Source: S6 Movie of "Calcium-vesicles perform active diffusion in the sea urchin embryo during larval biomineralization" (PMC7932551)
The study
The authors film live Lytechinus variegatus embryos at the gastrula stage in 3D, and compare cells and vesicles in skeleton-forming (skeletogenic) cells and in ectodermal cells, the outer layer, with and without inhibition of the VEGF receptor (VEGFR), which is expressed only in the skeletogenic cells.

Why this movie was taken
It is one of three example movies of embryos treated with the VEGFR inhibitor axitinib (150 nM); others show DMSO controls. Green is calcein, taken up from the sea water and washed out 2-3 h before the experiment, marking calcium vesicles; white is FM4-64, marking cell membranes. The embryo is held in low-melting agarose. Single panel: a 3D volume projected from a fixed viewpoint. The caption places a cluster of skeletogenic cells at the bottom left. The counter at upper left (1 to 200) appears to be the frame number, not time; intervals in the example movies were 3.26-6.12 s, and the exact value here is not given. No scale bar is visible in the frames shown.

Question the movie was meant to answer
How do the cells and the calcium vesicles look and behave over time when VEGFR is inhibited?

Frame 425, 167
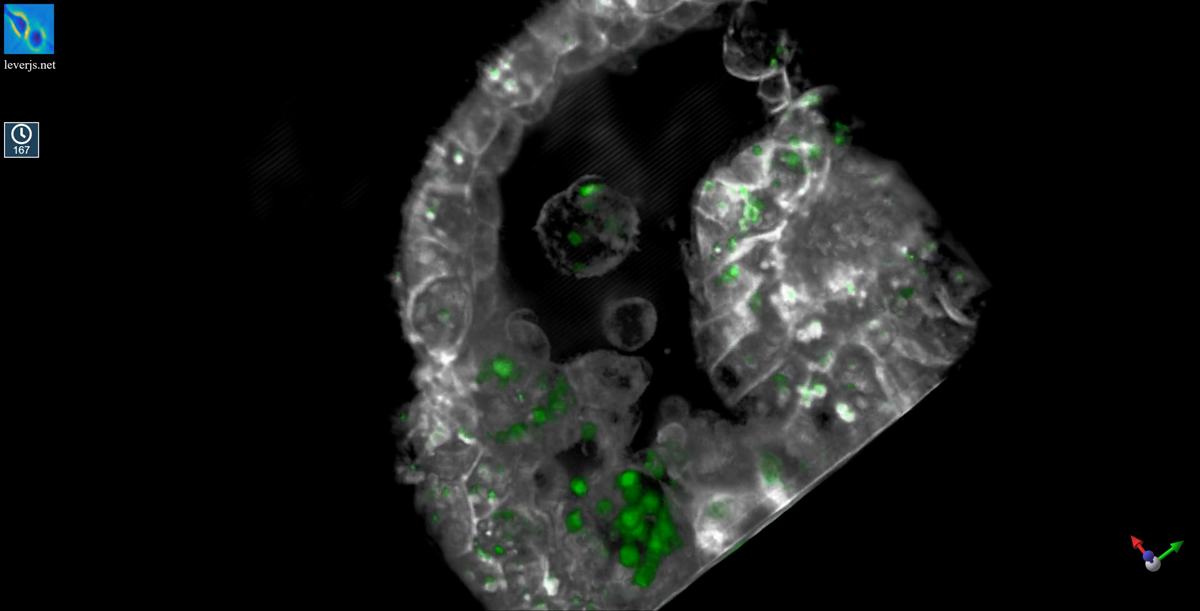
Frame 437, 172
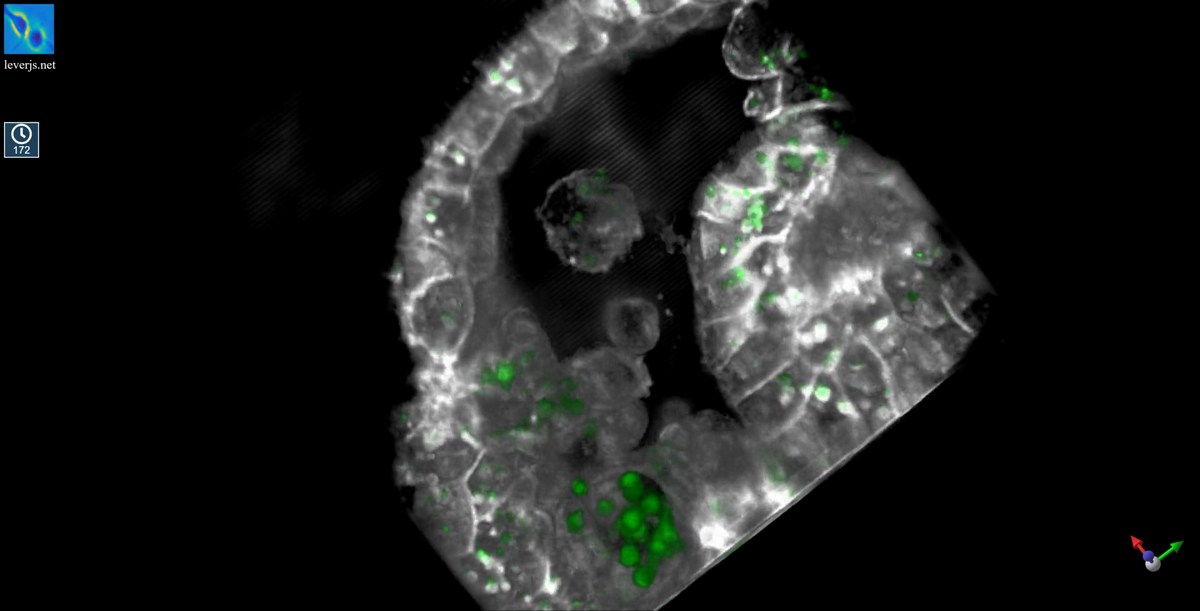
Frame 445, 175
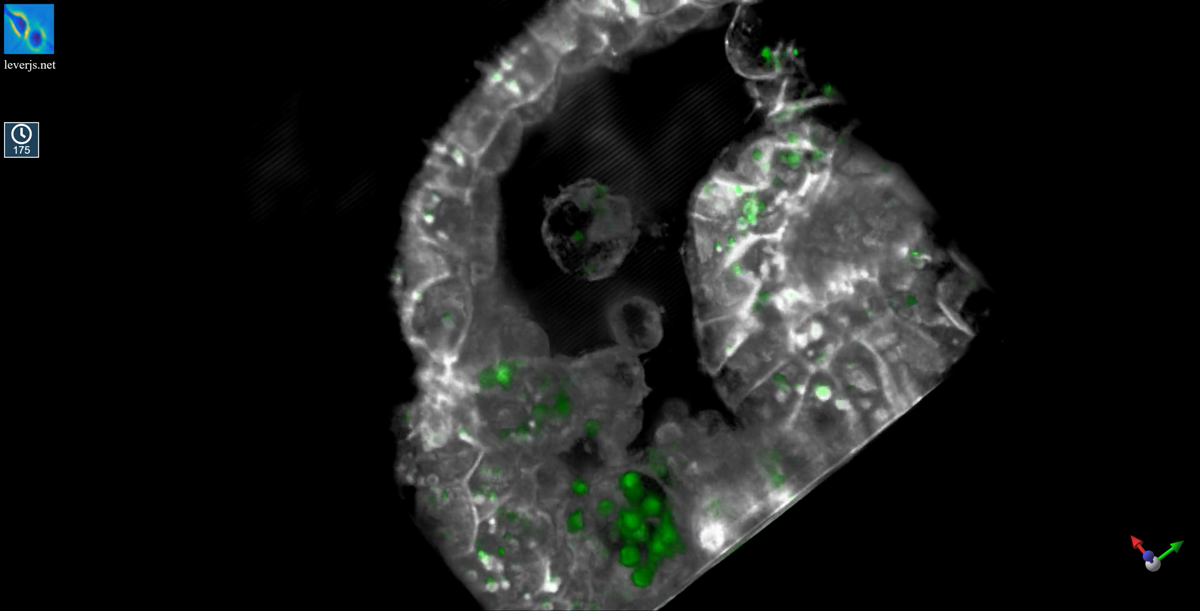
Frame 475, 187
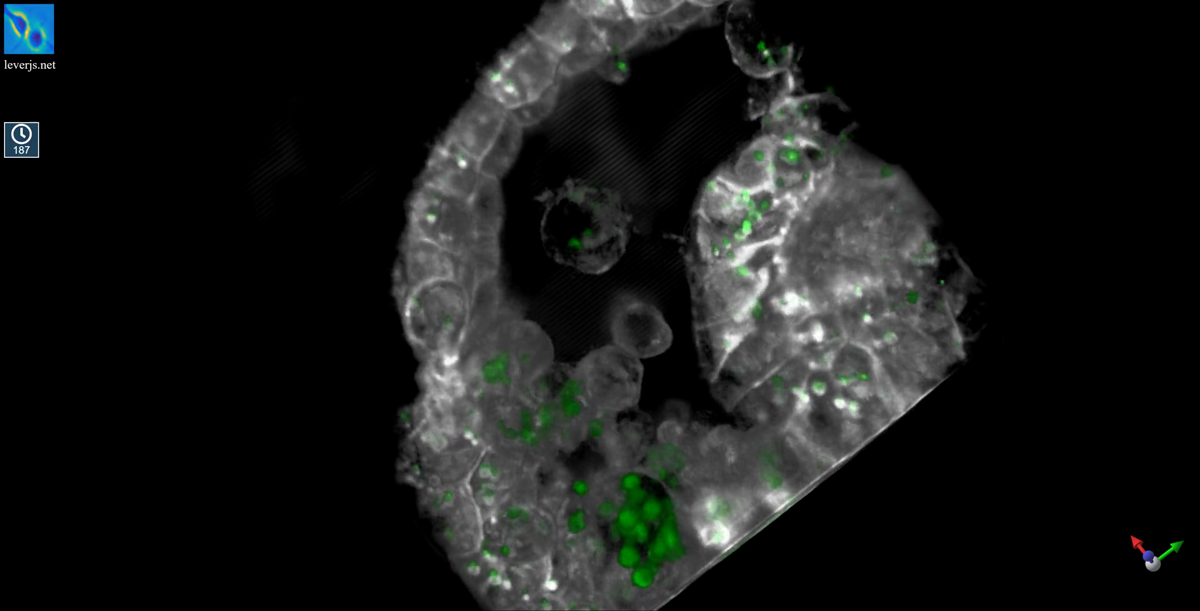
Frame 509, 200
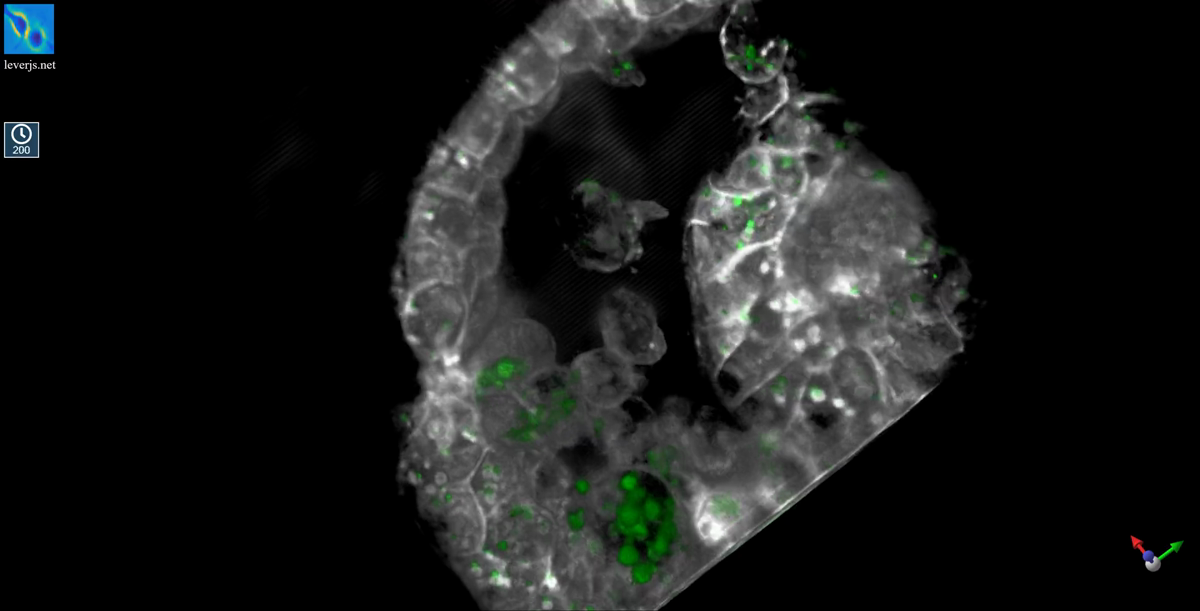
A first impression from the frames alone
A membrane bridge from the gut tip appears to join a blastocoel cell and carry calcein vesicles. Seen: the gut-tip process and the neighbouring lobed cell are separate early. By about frame 392 a bright membrane stalk spans between them and remains, in changing shape, to the end. Calcein spots line the process, and the lobed cell shows clear calcein from about frame 421, having shown little in most earlier sampled frames. Inference: a lasting contact, or even a cytoplasmic or tunnelling-type bridge, could let stored calcium compartments pass between cells. Established: gut-tip mesenchyme extends filopodia, and skeletogenic cells fuse through theirs. Vesicle passage itself is not followed here, and the cell could simply have entered the imaged depth.

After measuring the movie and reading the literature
Sea urchin cells touch, but calcium transfer unproven
In one drug-treated sea urchin embryo a process at the gut tip touches a wandering cell, lets go and later stays against it, and the cell then shows more calcium-dye vesicles, but the one vesicle seen riding up the process was not seen to enter and the cell had already shown dye before the first touch.

Mesenchyme cells at the gut tip of a sea urchin gastrula send processes into the body cavity, where other mesenchyme cells roam. The first reader saw a late membrane bridge between such a process and a lobed cell and suggested that calcium vesicles could pass across. The movie cannot test passage: it is a fixed projection of a volume, and I could not check membrane continuity in depth, shared cytoplasm or vesicle entry.

What is seen, for 1 cell pair in 1 embryo, is contact in projection. Over 52 late time points from f378 the membrane link stays at 20 or more in 98-100% of cases for 8 seed placements, while a decoy pair does so in 1 of 200. The pair also touch earlier, at f74-f115, then part, with a brief touch near f301-309. The late link keeps changing shape and is not a steady tube.

The calcein evidence points both ways. Against transfer, the cell shows calcein in 6 of 6 time points just before its first contact, and faint spots are back in it at f393, before the process's own bright spot reaches the junction. That single spot rides the process, reaches the outer flank of the junction at f406-f411 alongside separate cell spots, and is lost at f414. Its entry was not seen.

For transfer, or at least for a real change, the cell had no detectable calcein in 107 of 107 time points from t48 to t154, and calcein in all 46 afterwards. I expected visible cell area to explain this. It does not: at matched area calcein was present in 0 of 51 earlier time points and 17 of 17 later ones. Rotation, depth position, display gain or uptake remain possible and untested. Green also rises elsewhere in the embryo, and one free round cell gains and loses calcein with no contact seen. The later signal is larger than one riding spot, although the first small rise is not.

By eye, similar contacts appear in 3 of 5 other movies opened, two of them DMSO controls, so I do not attribute contact to the drug; rates were not compared.

The paper reports filopodial contact and fusion among skeletogenic cells and free-moving mesenchyme, but I found nothing on this pair in Figures 1-5, S1 or S3 or in the passages read. Elsewhere, skeletogenic filopodial contact without KirrelL does not lead to fusion, and blastocoelar cells form networks. My reading is ordinary mesenchyme contact, about 60%, with the late calcein rise unexplained.

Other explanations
1. Overlap in projection, no true contact (about 14%). For: depth is lost in the rendering. Against: bottleneck of 20 or more in 98-100% of 52 time points against 1 of 200 for the decoy pair; stalk and cell margin deform together.
2. Cytoplasmic bridge, fusion or other direct vesicle passage (about 8%). For: lasting late contact; 1 spot climbs about 20 px to the junction and is lost; calcein rises after it. The cell's green just after loss (1,300-2,800 at t163-t166) is not larger than one such spot (3,100-7,700 when bright; different windows), so the first step could fit one vesicle. Against: entry not seen; cell spots appear before the spot arrives; the later median of 15,274 exceeds one spot; calcein present before first contact.
3. Engulfment of a process tip or shed bleb (about 8%). For: blebs and lobes at the junction. Against: none followed inside.
4. The lobed cell is a different cell late from the one seen early (about 10%). For: little in view at f120-f220. It would remove the pre-contact calcein argument.
5. VEGFR inhibition causes the contact: not supported; comparable contacts by eye in 2 DMSO movies; no rate was compared.

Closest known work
Nearest opened: PMC7932551 (source, passages and figures): filopodial contact and fusion among skeletogenic cells, free mesenchyme. Left as new: this particular gut-tip to blastocoel-cell contact, which re-forms after a break.
PMC8903837 (opened in passages): skeletogenic cells fuse through filopodia using KirrelL; without it, contacts do not fuse. Same: filopodial contact. Differs: skeletogenic cells, no calcein.
PMC3892164 (opened in passages): blastocoelar cells form a network by prism stage and some arise from the gut wall. Same: linked blastocoel cells. Differs: another species, fixed tissue, no vesicles.
PMC11257967 (abstract only): review of protrusions that transfer material; not sea urchin.

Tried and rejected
Late bridge as first contact: rejected, earlier contact at f74-f115. Calcein absent before contact: rejected for t24-t29, 6 of 6, if it is the same cell. Visible area as the cause of the late calcein: tested and failed (0 of 51 against 17 of 17 at matched area); my earlier stronger depth claim is withdrawn. Riding spot entering the cell: not shown. Upper-left cell as a second control: dropped, my box missed it. Seven literature searches, open-access titles and abstracts only, gave no sea urchin report of vesicle transfer between these cells.

